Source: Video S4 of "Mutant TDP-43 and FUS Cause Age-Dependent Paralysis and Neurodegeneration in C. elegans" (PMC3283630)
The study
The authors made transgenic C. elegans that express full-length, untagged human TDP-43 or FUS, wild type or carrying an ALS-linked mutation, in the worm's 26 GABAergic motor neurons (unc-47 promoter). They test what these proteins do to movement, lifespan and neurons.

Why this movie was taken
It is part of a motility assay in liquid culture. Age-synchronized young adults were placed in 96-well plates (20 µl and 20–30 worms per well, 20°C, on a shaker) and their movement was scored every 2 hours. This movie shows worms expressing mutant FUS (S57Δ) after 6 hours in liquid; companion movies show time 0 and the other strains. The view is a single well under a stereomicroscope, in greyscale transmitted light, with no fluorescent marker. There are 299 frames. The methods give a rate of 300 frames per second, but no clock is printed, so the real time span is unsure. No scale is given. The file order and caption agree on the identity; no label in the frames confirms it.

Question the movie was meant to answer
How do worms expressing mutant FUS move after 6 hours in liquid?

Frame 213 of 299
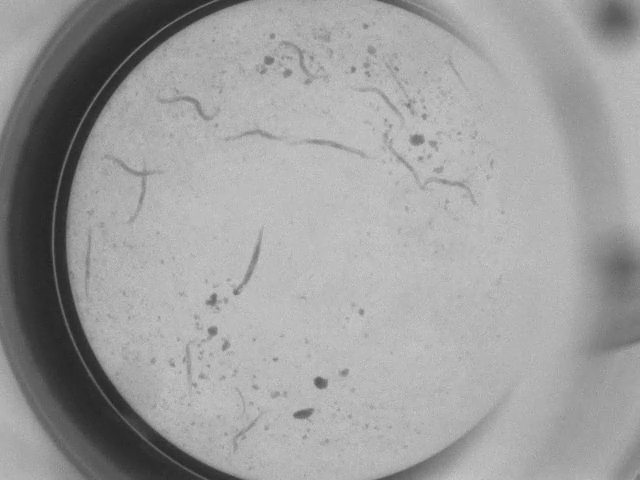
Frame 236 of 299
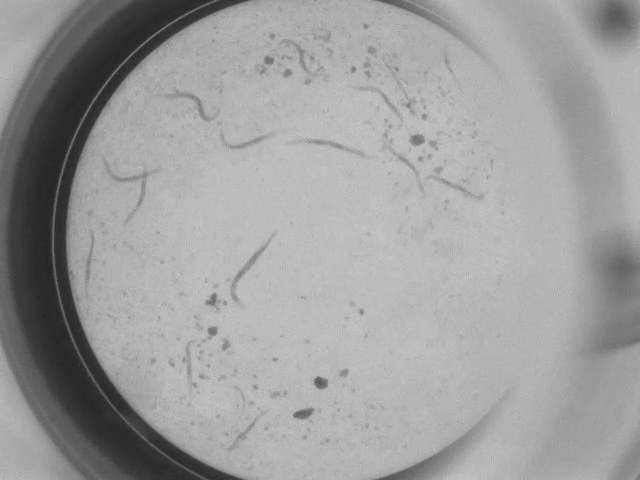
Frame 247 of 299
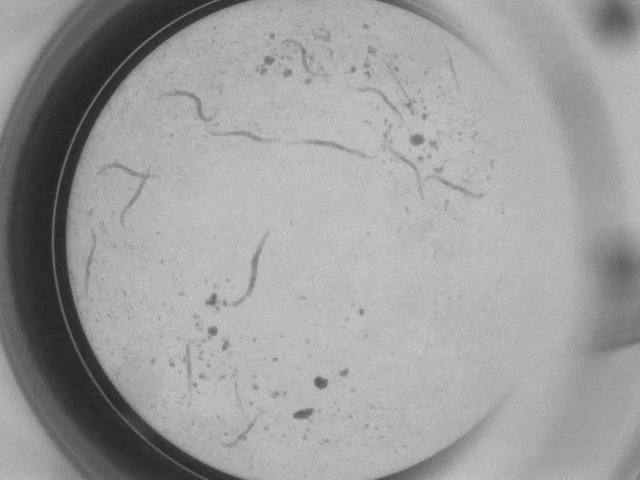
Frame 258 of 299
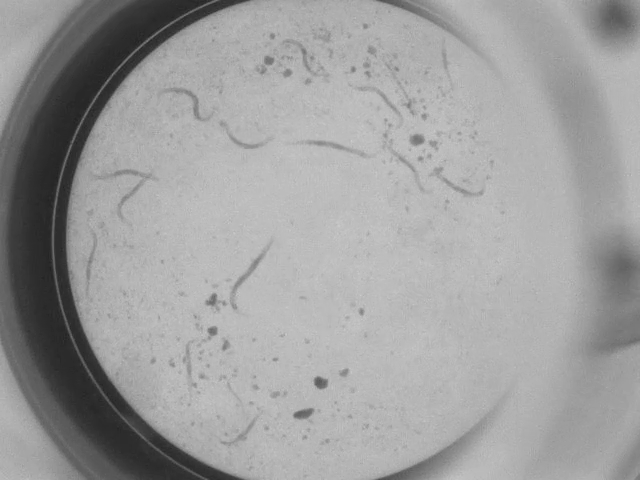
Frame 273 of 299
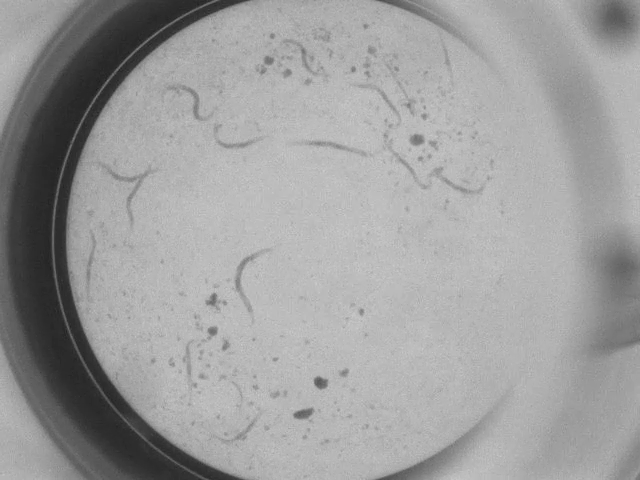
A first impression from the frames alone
The swimmer's long pause and slower strokes begin as its leading end reaches a clump, so this may be a sensory response and not circuit failure. Frames: the lower swimmer drifts toward its leading end until the tip lies beside the dark clump at about frames 205-230. Its nearly straight pause (221-232) falls in that window, and its tip bends toward or onto the clump near 247. Its late cycles then lengthen from about 24 to 28-29 frames, while the upper swimmer, far from any clump, does not slow. Known: C. elegans slows and changes gait on meeting bacteria or surfaces, through mechanosensory and dopamine pathways. Inference: the 'missed beat' and later slowing may reflect contact with food or debris instead of fading GABA output or fatigue. The earlier skipped reversal (124-140) happened away from the clump, so this cannot explain every interruption.

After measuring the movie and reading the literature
Worm pauses at debris, but also away from it
A swimming worm touches a debris particle and holds straight for about 12 frames, but 5 of 7 similar interruptions in three worms happened away from any clump, so debris is not needed for such pauses, and whether it caused this one cannot be told.

The decisive tests come first: nobody can say from these movies whether touch caused this pause. That needs a matched rate of pauses near and far from debris, debris-free wells, inert beads and touch or dopamine mutants. None could be run here.

What the first reader saw is real. The lower swimmer touches the clump: a satellite particle, steady to within 0.2 px for 200 frames, moves about 2 px at 217-218 as the tip reaches it, while the main clump stays put. That rules out different focal planes. The worm then holds nearly straight to about 231. Right-bend intervals are mostly 22-26 frames; the one across this pause is 41, and the last two are 27 and 29.

Contact with a clump is not needed for such interruptions. I count seven low-bend spells in three worms. Five lie away from a clump: the same worm at 124-142, short of a speck and moving none; the upper swimmer, with one 38-frame interval; and three spells in one swimmer of the same strain at time 0 (movie S3), the longest at 234-244 with both ends 50 px or more from detected debris. Two of the seven have an end at debris. These counts are not matched for exposure. The upper worm overlaps a neighbour and the S3 worm is near the wall, so few are perfect open-water cases.

For this event the timing is mixed. The head shortens from about 208 and the left bend is weak at 214, before the particle moves. But the faint tip was already within 5-8 px at 205-207, so an earlier light touch is possible. An earlier contact at 179-184 moved another speck. The next right bend fell in the usual range, but the following left-bend interval was long (31 frames) and a short slow spell was flagged at 181-185. In the S3 worm, one of four spells fell in the 12% of frames close to debris. These favour some effect of contact. On the other side, two of two other S3 swimmers passing near debris keep their beat.

The late slowing rests on two cycles with larger bends and undiminished bending speed, so it is not a weakening.

The paper scores only percent paralysed (Figure 10). Brief rests in wild-type swimming are known (PMC7478975); touch among posts speeds swimming. I favour an ordinary interruption coinciding with contact (about 0.6); contact prolonging it remains open (about 0.25). Cause, mechanism and any role of the transgene are untested.

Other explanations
1. Contact prolongs or modulates an interruption and lengthens later strokes: about 0.25. For: particle moved at 217-218, then the hold; long later cycles; 31-frame interval after the 179-184 contact; one 13-frame half-cycle near debris in the S3 pausing worm (others 6-8). Against: 2 of 2 other S3 swimmers, with a tip within 4 px of debris in 32% and 24% of frames, keep 13-16 frame cycles (near half-cycles 5-9, far 6-8); projected nearness is not proven contact. 2. Contact alone triggers the pause through touch, dopamine or serotonin: about 0.08. No genetic or chemical test; 5 of 7 spells lacked clump contact. 3. Mechanical blocking: about 0.03. The satellite is movable and the worm bends away freely afterwards. 4. Fading GABA output or fatigue: about 0.04 for this event. Bends recover to 101 deg, and such spells exist at time 0; an effect of the transgene on pause rate is not tested. 5. File artefact: rejected; jumps only at 120-121 and 240-241.

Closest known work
Nearest: PMC7478975 (opened by passages): wild-type swimmers show sub-second to long rests, including brief 'posing', with or without food. Same: brief interruptions in liquid. Differs: posing is in a bent posture; several of ours are straight; debris contact is not described in the passages read. Left as new: only one particle strike followed by a hold, in one worm. PMC2834598 (opened by passages): minutes-long quiescence in liquid, increased by food and by loss of GABA. Same: both factors bear on stopping; differs in time scale. PMC2430527 (opened by passages): among posts, swimmers beat faster (1.5 to 1.92 Hz), enhanced swimming dependent on mec-4/mec-10; opposite in sign to the proposed slowing. PMC13401234 (only abstract and start returned): slowing on food contact through serotonin and dopamine on a bacterial lawn.

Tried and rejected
Skeleton tracking of the lower swimmer truncates frames 1-30 and the pale tip, so contact was judged by eye and by particle displacement. Automatic multi-worm tracks include crossings, merged and wall objects; only four swimmers were re-tracked, and the S3 gap at 258-263 is a lost track. The strict hold detector of a check returned only 181-185 and missed the visible 221-231 pause, so it is not used as a negative, but its one hit coincides with the earlier speck contact. The bend-range detector of a check finds the visible S3 pause; it was not run on the main movie. The S3 worm's longest spell is 22 px from the dark wall (others 28 and 48 px), so wall effects are not excluded. The upper swimmer's rear overlaps a still neighbour during its hold, and small faint specks lie nearby. The main lower spell at 124-142 is near, not touching, a speck. No cross-strain comparison was attempted.

